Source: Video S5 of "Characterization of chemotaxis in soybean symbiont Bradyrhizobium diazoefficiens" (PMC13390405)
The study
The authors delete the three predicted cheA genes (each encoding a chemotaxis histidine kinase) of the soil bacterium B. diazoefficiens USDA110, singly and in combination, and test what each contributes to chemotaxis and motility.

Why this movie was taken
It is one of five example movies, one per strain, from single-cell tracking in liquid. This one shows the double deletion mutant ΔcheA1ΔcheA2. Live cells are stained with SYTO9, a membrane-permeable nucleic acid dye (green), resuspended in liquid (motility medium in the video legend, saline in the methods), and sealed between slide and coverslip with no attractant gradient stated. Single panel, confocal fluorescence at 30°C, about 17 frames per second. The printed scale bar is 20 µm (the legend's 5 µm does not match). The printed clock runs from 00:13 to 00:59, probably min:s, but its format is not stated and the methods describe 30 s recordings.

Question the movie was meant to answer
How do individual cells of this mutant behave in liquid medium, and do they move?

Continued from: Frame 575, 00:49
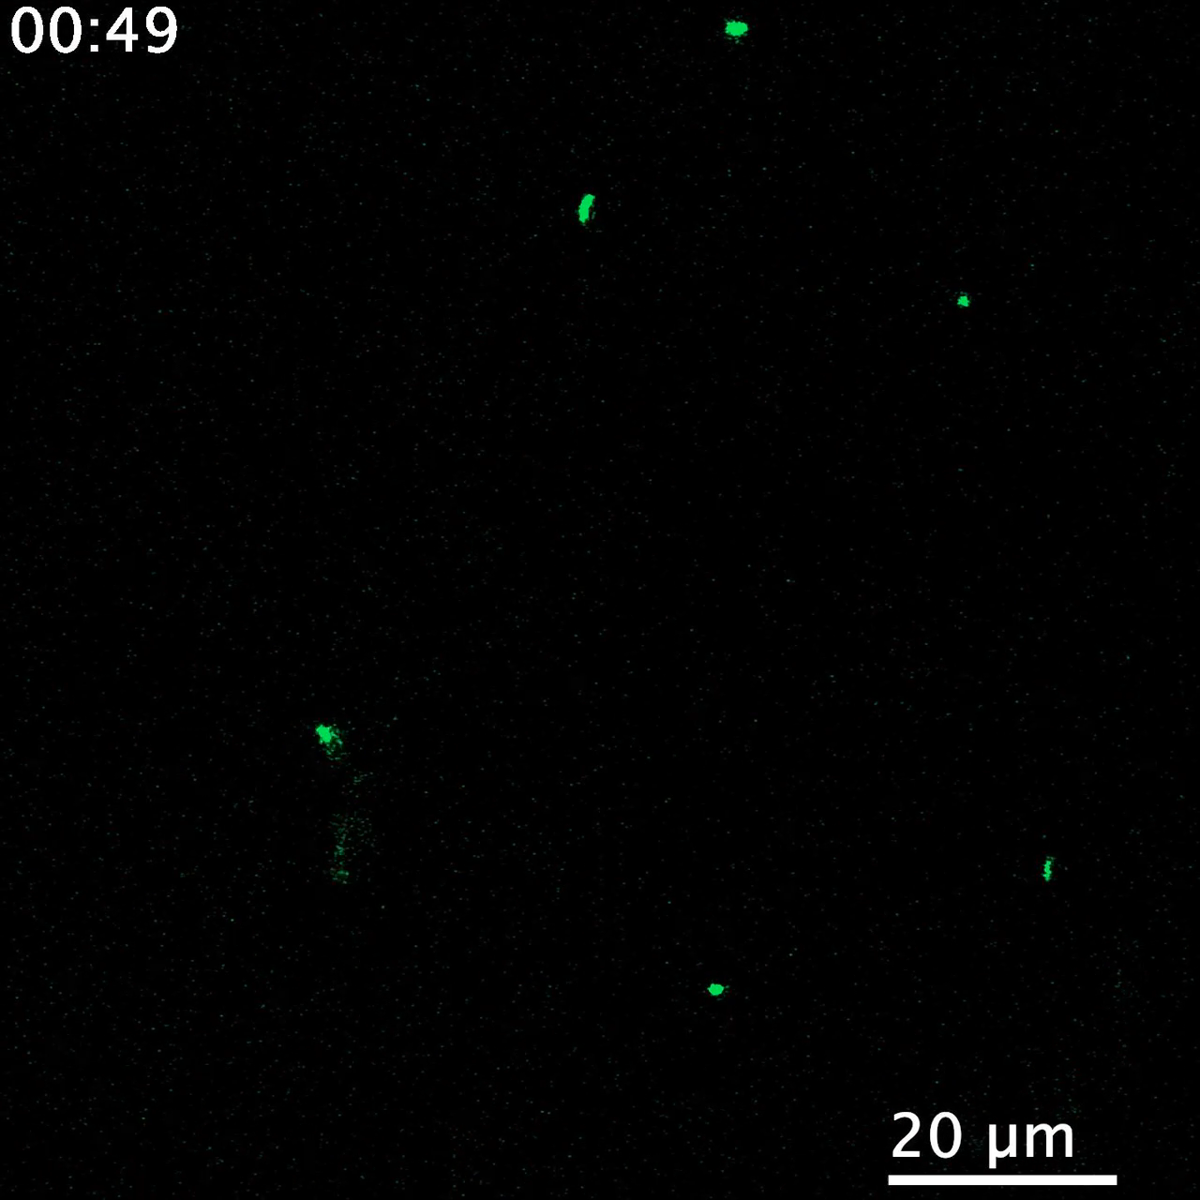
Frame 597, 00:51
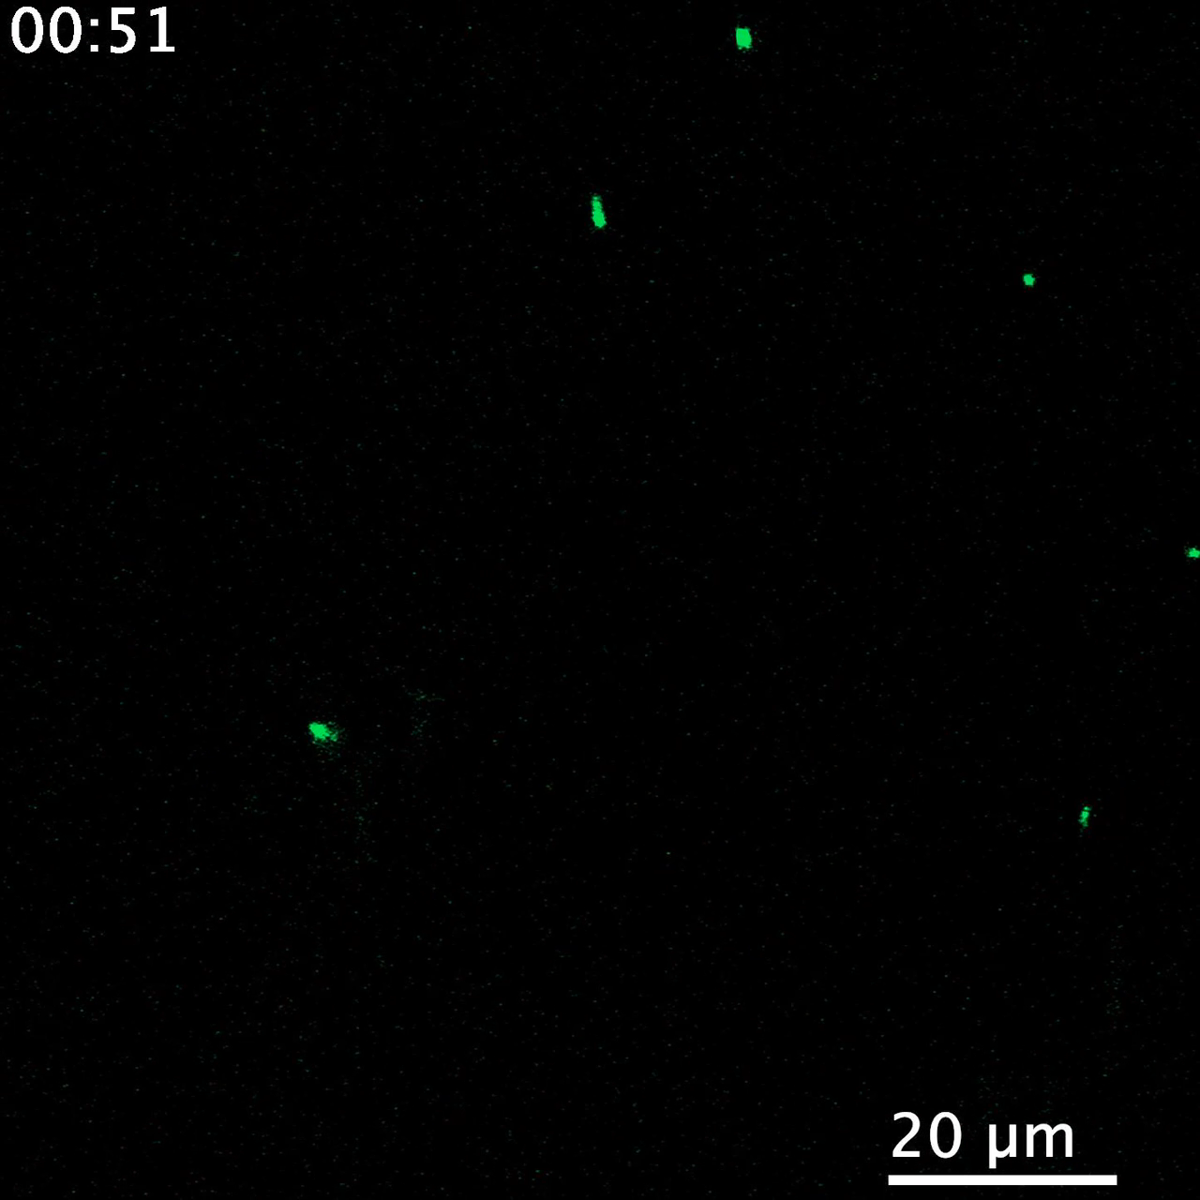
Some mutant cells are still moving through the plane, probably by flagellar thrust, while the persistent cells tumble in place. Beside the lower rod, the blurred neighbour sharpens into a compact cell and moves about 3 µm away from the rod in a third of a second before fading farther along the same line, about 10 µm/s. This confirms a second cell, probably swimming obliquely across the plane. A faint streak closer to the rod persists, so the neighbour explained only part of the blur.

The outward cell, which had just made a short step, fades in the next look while still shifting the same way, favouring a turn in depth over lost thrust. Two lower-field cells fade while shifting about 2–4 µm. Three cells appear on the outer side at the end; one lies in line with the path of a faded cell, and faint sightings between them suggest one cell that moved about 6 µm in 2 s, slow swimming or drift in and out of the plane.

The upper rod and upper-edge cell reorient while shifting only about 1 µm. They stay visible throughout, so focus drift does not explain the turnover.

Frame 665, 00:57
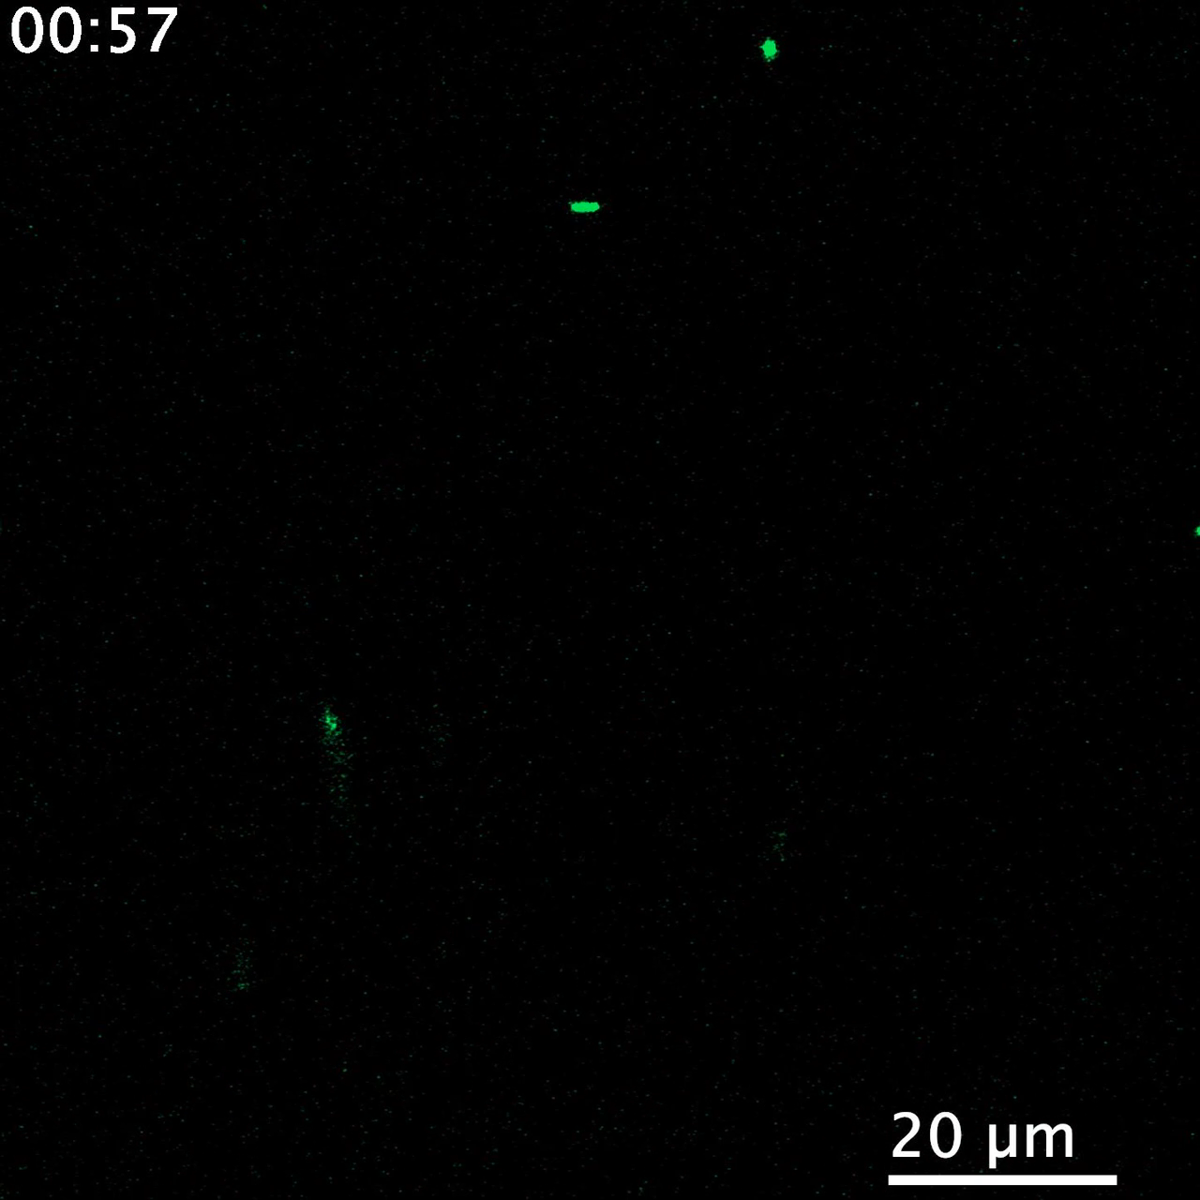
The persistent mutant cells keep tumbling without making runs, but swimmers still cross the plane. One enters near the opposite edge, below the level of the lower rod, and covers about 10 µm in 0.7 s, roughly 15 µm/s, along a gently bending path. Shortly after, a cell above the lower rod moves 3.5 µm between two sightings, about 20 µm/s. Near the end a third heads inward through the lower field, fading as it goes, about 8 µm in half a second. None visibly reverses.

The upper rod swings from steep to crosswise within a second, goes on to steep through compact views, and ends crosswise, yet finishes only about 1 µm from its start. The first swing is large for Brownian rotation, so occasional flagellar torque remains possible, though tipping can exaggerate it. The upper-edge cell shifts about 2.5 µm over six seconds, which diffusion can explain.

The outward pair fade within about a second. A faint lower-field cell stays within a few micrometres for about two seconds, so it is probably another wanderer.

The lower rod dims while its tail persists. Other faint cells are stretched in the same direction, so the tail is probably partly optical blur, weakening my earlier reading of its full length as a neighbour or tilted end.

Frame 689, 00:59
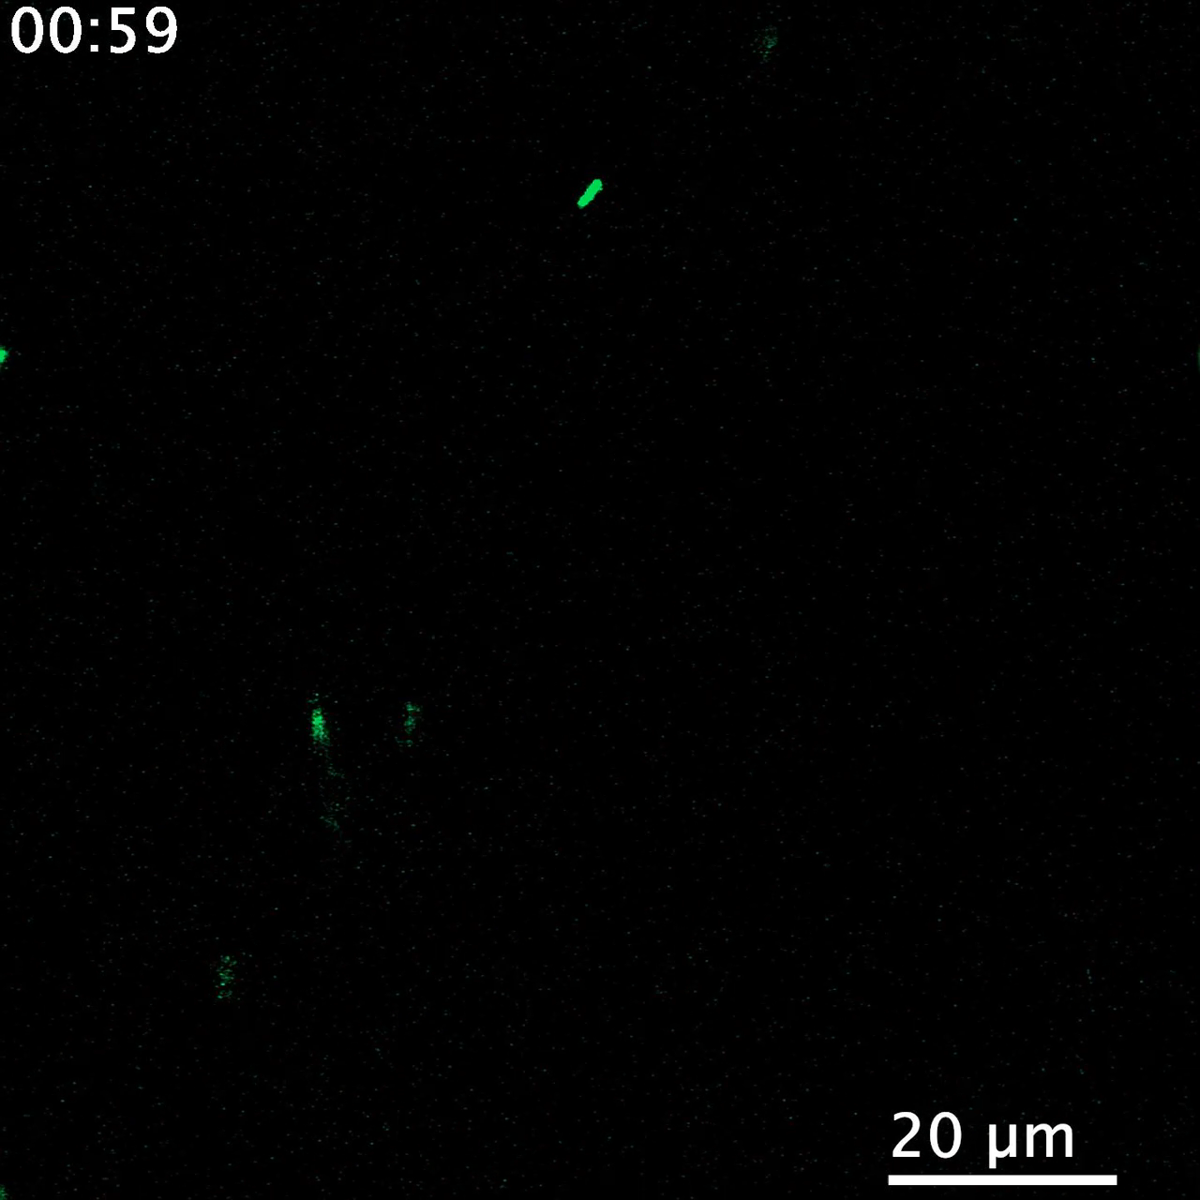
Flagellar swimming persists in this mutant to the end of the movie. The cell that had been fading in the lower field sharpens again and moves about 10 µm farther inward in half a second, near 20 µm/s, without reversing. Soon after, a separate cell enters higher up on the same side and covers about 12 µm inward in 0.9 s, near 14 µm/s; its path bends by about 45° without visible reversal before the cell fades.

The upper rod turns about 100° in 0.7 s, then keeps turning more slowly in the same sense to about 130° overall, while shifting just over 1 µm. Its length changes little, so tipping explains less here, strengthening the case for occasional flagellar torque. The upper-edge cell fades in place as this rod stays sharp. The lower rod and two faint neighbours shift 1–2 µm the same way, probably slow local drift.

Thus some cells retain propulsion without CheA1 and CheA2, while most persistent cells make no runs; altered steering cannot be judged from these few tracks.

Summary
In bacterial chemotaxis generally, CheA steers through CheY-P, while an ion gradient powers the flagellar motors. This mutant keeps only cheA3, and its cells show two behaviours. Some swim: one crosses part of the lower field at 00:14, two more leave in different directions at 00:19, another covers about 45 µm between 00:20 and 00:23, and the best-sampled run, 00:24–00:27, follows one cell for nearly 60 µm of path at about 20 µm/s. Around 00:29 one cell dwells for nearly a second and then sets off. No cell runs through the plane from about 00:31 to 00:40, but swimmers recur from 00:41 to 00:59. Their speeds average about 17 µm/s by the printed clock, mostly 13–25, along straight or bending paths without visible reversal. Opposed tracks beside nearly stationary neighbours at 00:26 rule out a shared flow. The persistent cells instead wander, tip in depth and tumble; their spread grows with time as diffusion predicts. The lower rod ends only about 9 µm from its 00:13 position by 00:59, which slow diffusion with slight drift would give. The edge rod followed early and the more inward rod followed after about 00:39 are different cells, visible together for several seconds, and each at times rotates faster than Brownian motion readily explains.

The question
Yes, some ΔcheA1ΔcheA2 cells move under flagellar power, while most of the persistently visible cells do not make runs. The movie answers the question partly. The intervals 00:20–00:23, 00:24–00:27 and 00:56–00:59 give the best evidence of swimming; the lower rod from 00:13 to 00:59 shows the diffusive behaviour. The swimming fraction cannot be estimated, because swimmers leave the thin focal plane quickly and stationary cells are over-represented. Speeds depend on the clock and scale bar: at the stated 17 frames per second the mean would be about 25 µm/s, nearer the 29 µm/s reported for wild-type smooth runs in earlier work (PMC4823718). The companion wild-type movie, timed the same way, also averages about 17 µm/s, so loss of both kinases causes no obvious loss of speed. Too few turns are visible, and there is no gradient, so the movie cannot show whether turning has changed or whether CheA3 still supports chemotaxis.

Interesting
The split between swimmers and non-swimmers may reflect cell-to-cell differences in flagella or motor energy, or damage from staining and handling. The wild-type movie also contains many persistent cells that make no runs, some of them fixed in place, so the split is probably not caused by the missing kinases. I am fairly sure of the split but not its cause. Labelling flagella and membrane potential during 3D tracking, in mutant and wild type, would test this.

The edge rod (00:28–00:30) and the later inward rod (00:57–00:59) turn strongly with little displacement, the first rocking back and forth, the second mostly in one sense. The inward rod stays within about 2 µm from 00:47 to 00:59, so loose tethering to the glass, or weak thrust from one flagellar system, is possible. My confidence is low to moderate. Faster imaging away from the glass, with paralysed-motor and single-flagellar-system mutants, would separate torque from diffusion.

Swimmers bend by roughly 40–50° without visible reversal. This could be smooth swimming after CheA loss, residual CheA3 control, or passive curving. The bends are moderately certain; any link to signalling is a guess. Comparing 3D turn statistics among wild type, this mutant and the triple cheA mutant would test it.

